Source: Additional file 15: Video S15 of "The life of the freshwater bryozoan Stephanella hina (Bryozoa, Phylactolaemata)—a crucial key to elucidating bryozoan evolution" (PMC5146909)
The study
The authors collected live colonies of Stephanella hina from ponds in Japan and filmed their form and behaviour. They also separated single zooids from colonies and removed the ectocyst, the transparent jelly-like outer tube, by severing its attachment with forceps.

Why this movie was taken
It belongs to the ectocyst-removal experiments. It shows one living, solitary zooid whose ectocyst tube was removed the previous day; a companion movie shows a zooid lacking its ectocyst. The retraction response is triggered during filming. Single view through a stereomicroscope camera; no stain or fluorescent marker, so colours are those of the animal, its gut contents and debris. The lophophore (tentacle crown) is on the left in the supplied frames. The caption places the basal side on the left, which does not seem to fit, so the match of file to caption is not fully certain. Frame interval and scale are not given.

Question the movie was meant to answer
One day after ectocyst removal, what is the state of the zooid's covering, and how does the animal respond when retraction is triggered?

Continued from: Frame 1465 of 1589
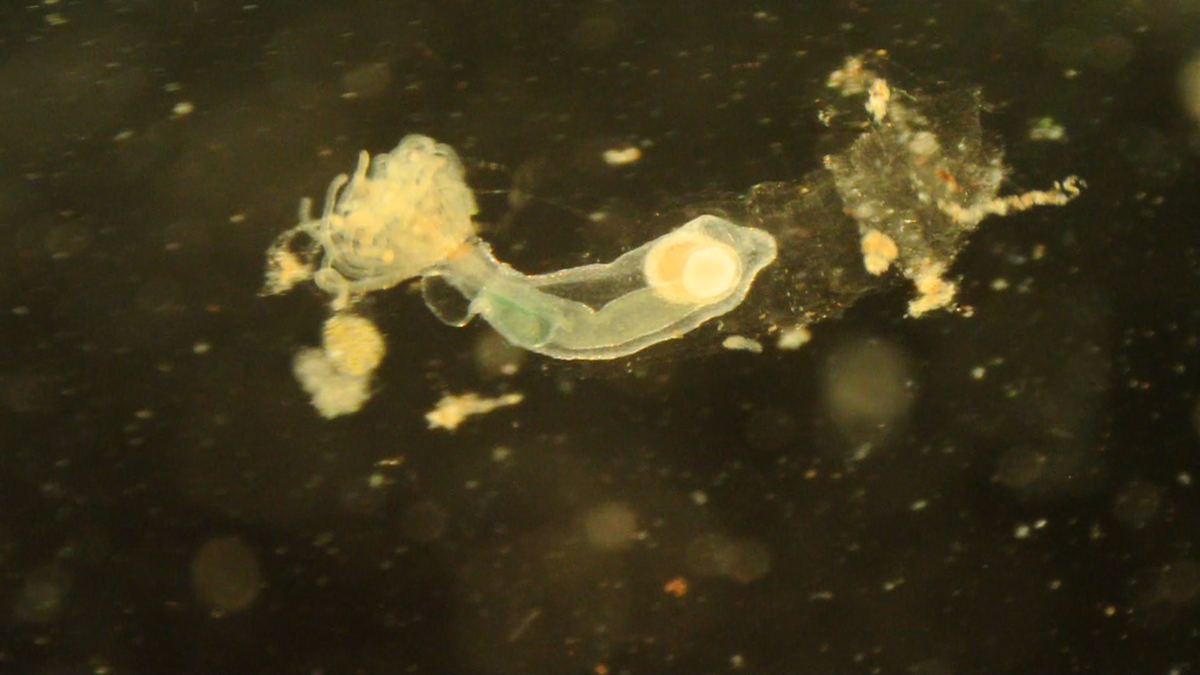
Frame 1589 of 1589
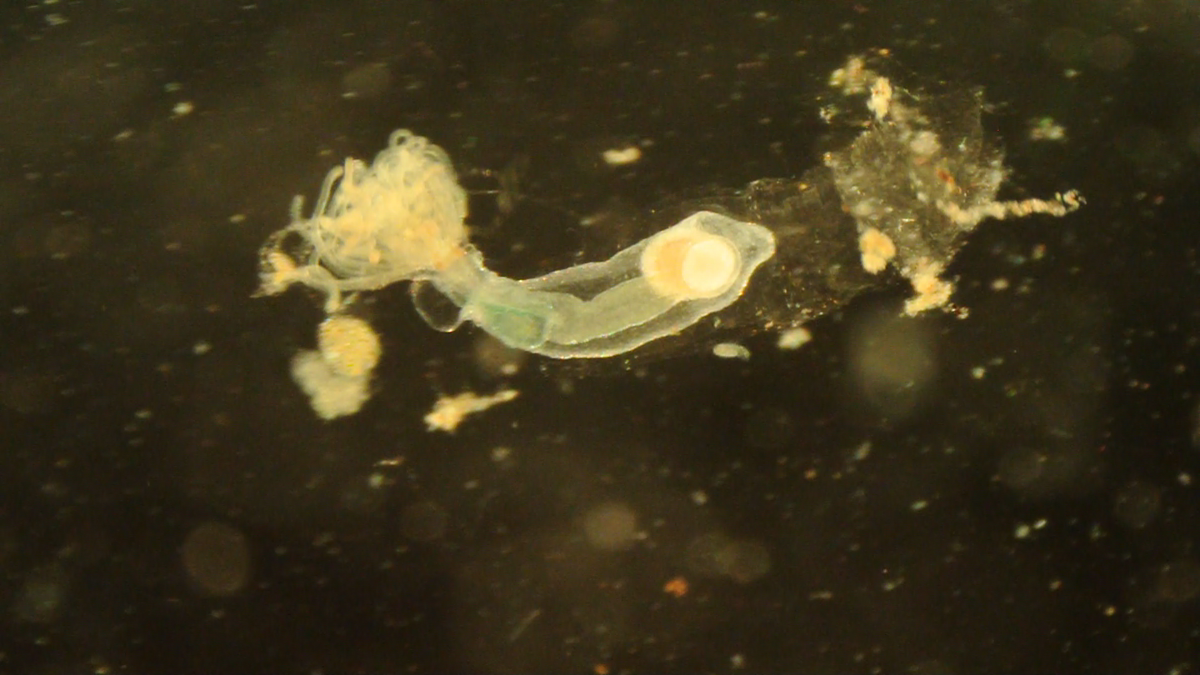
The zooid continues its gradual re-extension but has not resumed feeding when the movie ends. The crown, neck and greenish gut segment shift together away from the round body, which moves less, so this gain comes mainly from the trunk rather than further lengthening of the neck. The indented outline of the pale gut also smooths out, as expected if the gut is being drawn straight while the retractors ease and body-wall muscles pressurise the coelom. A few tentacles loosen from the top of the cluster, but most stay bunched with debris, and the bulge beside the neck persists.

The worm-like animal repeatedly curls and straightens beside the trunk without provoking withdrawal.

The film stays almost still around and beyond the base. Overall, one day after ectocyst removal, the zooid can still respond and slowly recover, but it never pulled its tentacles inside during filming. Loss of the old tube as a fixed anchor for the base, and so for the retractors, is the likeliest reason. The thin film evidently does not replace that anchor; it could be early replacement ectocyst or a remnant, and its secretion was not seen.

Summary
The zooid is a muscular, fluid-filled cylinder. In living phylactolaemates, body-wall muscles pressurise the coelom to evert the lophophore, and retractor muscles pull it and the gut inward (PMC7317743); in this species they originate at the basal attachment area (PMC7654017). Real times are unknown because the frame interval is not given.

The zooid began fully everted, with its tentacles in a feeding fan (frame 1). An instrument bent and parted the tentacles without visible withdrawal (57–69). By frame 73 the trunk had shortened into a C and the gut-to-round-body distance had fallen by more than half, probably through the retractors; it fell further by about 82. The lophophore stayed outside. The trunk tightened slowly until roughly frame 220–260, then held still to about 650 while individual tentacles kept flexing. The gut then moved back toward the lophophore (857), the trunk uncurled (1045–1361), and the crown end straightened and the neck lengthened (1433–1589), probably as retractors relaxed and coelomic pressure returned. By the end the gut-to-round-body distance was only about 60% of its starting value, and feeding had not resumed. The main contraction took about four frames; recovery was incomplete some 1,500 frames later.

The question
Partly answered. The zooid lacks a firm tube, but a thin, particle-studded film surrounds its basal trunk and continues into a wider, debris-coated piece (frames 1, 1589). That piece swings through a wide arc at a fairly steady distance from the base (173–1589), so it is probably tethered there. A freshly stripped zooid in companion Video S13 also hangs by its base from debris-coated remains. The wide piece could therefore be a remnant, and the thin film either remnant or early new ectocyst; no secretion was seen.

The response is clearer: stimulation shortens and curls the trunk and draws in the gut, but the tentacles never enter the body (73–1589), and slow re-extension follows (from about 650). A stripped zooid in Video S14 behaves similarly, whereas a zooid inside its tube in Video S7 pulls its whole crown in. The authors' caption to S14 blames the missing fixed point on the ectocyst. The base being drawn toward the crown here (73) fits that better than loss of side support. Injury, weak contraction or tentacles snagged on debris could still contribute, and the uncertain match of file to caption limits the conclusion.

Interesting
1. Tentacles curl and sweep separately while withdrawal is incomplete (93–657). Each tentacle has two longitudinal muscle bands (PMC7654017), so they may be controlled locally, independently of the retractors. Fairly confident of active flexion, less so of its control. Test: film tentacles at high magnification in still, debris-free water, with and without ganglion ablation or a muscle relaxant.

2. A clear, rounded bulge beside the lophophore base, absent at frame 1, is uncovered by about 750–857 and persists to 1589. It could be coelomic fluid ballooning a weak or damaged neck wall, or a fold of the neck that has not unrolled. Confident that it is there, unsure of its cause. Test: inject a coelomic dye, stain muscle with phalloidin, and compare zooids with intact tubes.

3. Posture recovers before feeding: the trunk straightens and the neck re-extends while the tentacles stay bunched with debris (1433–1589). Crown reopening may need higher pressure or a separate signal, or debris may simply hold it shut. Low confidence in any one cause. Test: film longer after a debris-free stimulus while tracking ciliary currents.

